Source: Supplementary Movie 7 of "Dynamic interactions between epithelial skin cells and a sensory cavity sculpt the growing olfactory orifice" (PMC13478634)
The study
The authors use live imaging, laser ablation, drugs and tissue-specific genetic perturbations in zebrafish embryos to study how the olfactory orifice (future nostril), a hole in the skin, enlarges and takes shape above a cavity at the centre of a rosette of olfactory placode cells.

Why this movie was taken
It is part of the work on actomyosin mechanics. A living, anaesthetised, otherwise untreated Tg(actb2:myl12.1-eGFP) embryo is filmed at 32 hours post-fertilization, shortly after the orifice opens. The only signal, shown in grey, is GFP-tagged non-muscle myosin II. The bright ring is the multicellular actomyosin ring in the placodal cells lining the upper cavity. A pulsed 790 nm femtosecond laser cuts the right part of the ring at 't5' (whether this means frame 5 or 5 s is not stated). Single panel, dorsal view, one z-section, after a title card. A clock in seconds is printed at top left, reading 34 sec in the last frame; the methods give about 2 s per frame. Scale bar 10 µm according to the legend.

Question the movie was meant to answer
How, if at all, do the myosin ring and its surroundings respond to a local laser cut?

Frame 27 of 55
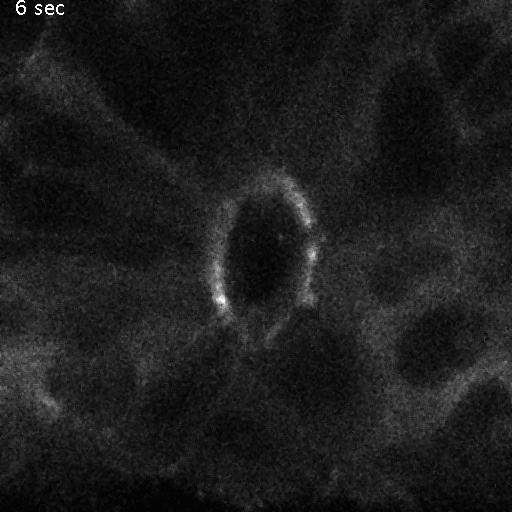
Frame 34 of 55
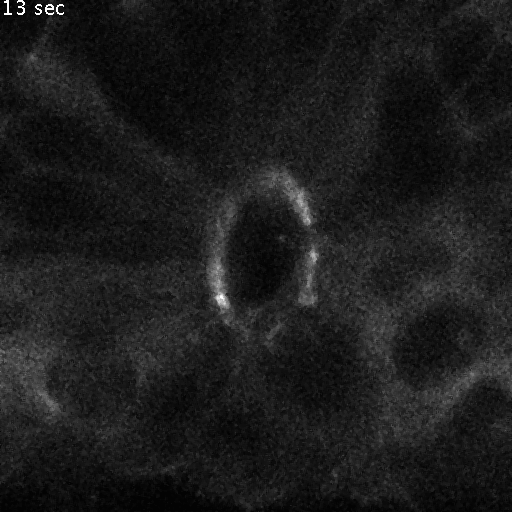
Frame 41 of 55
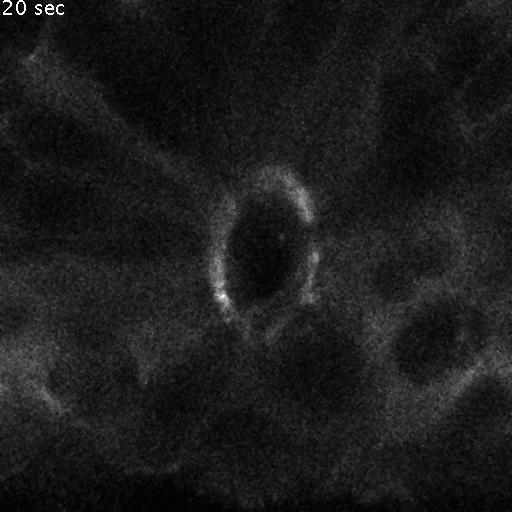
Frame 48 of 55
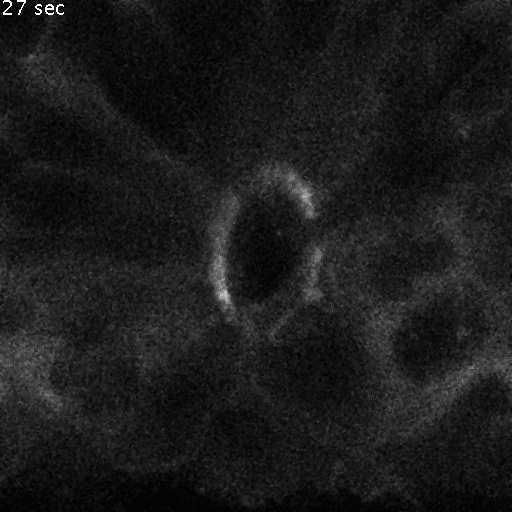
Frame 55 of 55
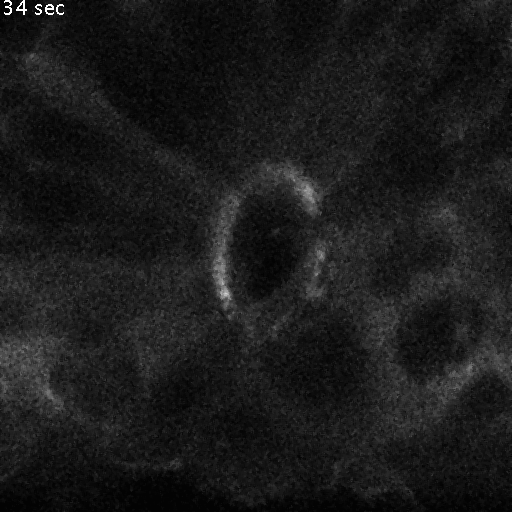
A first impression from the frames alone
The cut cable parts by slow creep rather than a fast spring. The frames show the gap appearing at once with the ends barely displaced. It then widens gradually, and most of the widening is done by about 24 s on the clock. In many epithelia a taut, cleanly cut cable retracts fastest in the first seconds. Inferred explanations are modest tension, strong coupling of the ring to the apical cortex and rosette below, or a partial cut with intact actomyosin outside this section. The kinetics could therefore report friction or anchoring as much as tension.

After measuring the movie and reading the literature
Cut myosin ring parts slowly after initial hole
When a laser cut the myosin ring under one fish embryo's future nostril, most of the hole seen in the first picture was light wiped out by the laser, and the two ends then moved apart slowly over the following half minute on the movie's clock.

What could not be tested comes first: there is one cut, in one embryo and one plane (1 of the paper's 16), without bleach-only, graded-power or myosin-inhibited cuts, and with an uncertain frame time (clock 1 s, Methods about 2 s). The cause of the kinetics is therefore open.

Just after the zebrafish nostril opens, a myosin ring lines the top of the sensory cavity. The paper cuts it and reports an immediate recoil. The first reader saw a gap that appears at once and widens slowly, and in this movie that is right.

In the first frame after the cut about 1.6 um of bright cable is gone, while the cable beside it has hardly moved. Against pre-cut frames given known movement, that frame fits 0-0.2 um of opening. The gap then widens by another 1.4 um over 29 frames. Landmarks outside the erased stretch confirm real separation of 5-8 pixels, depending on the landmark. Sham pairs on the uncut ring stay within 1.8 pixels, and simulated drift, bleaching and blur give essentially none. Correcting for tissue drift does not remove it.

Some measurements temper this. About 70% of the widening is done by clock 24 s, with no clear plateau; gap width fits a straight line as well as a relaxation curve. Late movement is mostly the upper stump, and tilt through focus cannot be checked.

A by-product concerns the measure, for this example only. In my approximation of the paper's PIV, windows clear of the gap show no immediate recoil (-0.1 pixel). Windows touching it read 8.7 pixels, yet 7.6 when the dark gap is pasted into frames without movement (4.3 against 3.2 with another grid). Most of that reading is vanished light, though a small true recoil remains possible. I did not run MatPIV with the authors' settings, and this embryo's point in Fig. 4b is not identified. The paper's conclusion of tension is not overturned; later separation offers it some support.

Modest tension relaxing against attached cortex and rosette is the likeliest reading (about 60%); a cut incomplete in depth is next. Slow recoil is not strange: the nearest protocol records about 90 s and warns about bleaching. A fly placode cable is much faster, and a zebrafish cytokinetic band is stopped by anchoring. The source figures, supplement and review passages I read do not show the slow phase. Next: track ends in all 16 cuts and add bleach-only controls.

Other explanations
1. Partial cut, actomyosin intact above or below the plane (about 20%). For: one z-section, small early recoil. Against: no bridging signal in the plane. Untested in depth.
2. Drift or focal tilt as the main cause of widening (about 10%). For: upward drift, late rightward shift and blur, one-sided late motion. Against: sham pairs within 1.8 px, drift/blur null near 0, background predicts slight compression. True z-tilt is untested.
3. Bleaching only, then local damage or myosin loss at the ends (about 10%). For: near-zero first displacement; PMC10366990 warns weak power only bleaches. Against: landmarks away from the gap separate. Needs a bleach-only control.
4. Large fast spring between frames: not supported; above about 0.2 um it is outside the calibrated range. A retraction hidden inside the erased 1.6 um, without moving nearby landmarks, is not excluded.

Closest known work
Nearest: PMC10366990 (opened, passages), PIV recoil protocol. Same: before/after PIV beside a femtosecond cut, about 90 s of recording to reach the plateau, pre-cut PIV control, manual edge tracking as validation, warning that low power only bleaches. Left as new: the slow time course for the placodal ring in one embryo, and a no-motion pasted-gap control for this example.
PMC13478634 (source, opened in passages): same cut, initial velocity only.
PMC3562440 (opened, passages): fly salivary placode cable, 0.54 um/s, 7.5 um maximum displacement, 'rapid retraction'; much faster and larger.
PMC12916326 (opened, passages): zebrafish cytokinetic band, 7.8 um in 10 s, halted by anchoring; same anchoring idea, different structure.
PMC6424563 (opened, passages): anillin overexpression slows recoil while a tension sensor rises; recoil speed is not tension alone.
PMC5665469 (opened, passages): zebrafish extrusion ring force by impulsive loading; no comparable curve read.

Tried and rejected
Duplicate frames: none. First boxes included erased pixels and gave a false -3 px jump of the upper stump; replaced. Invented-mask PIV nulls varied and often exceeded the real reading (4.0-5.9 against 4.6 px); another box set gave 4.0-6.6 against 4.65 px, but its synthetic-motion cases read higher still (7-9 px) because their mask was wider. Replaced by pasted real gaps. My first draft set calibrated edge opening against uncalibrated landmark motion; corrected to edge against edge (0-0.2 um, then 1.4 um). Uniform and affine drift, and in-plane blur, rejected as the cause. The upper left-flank landmark is nearly featureless, so two of three shams are weak; the third uses the ring top. Literature searches for the erased-signal artefact were shallow.

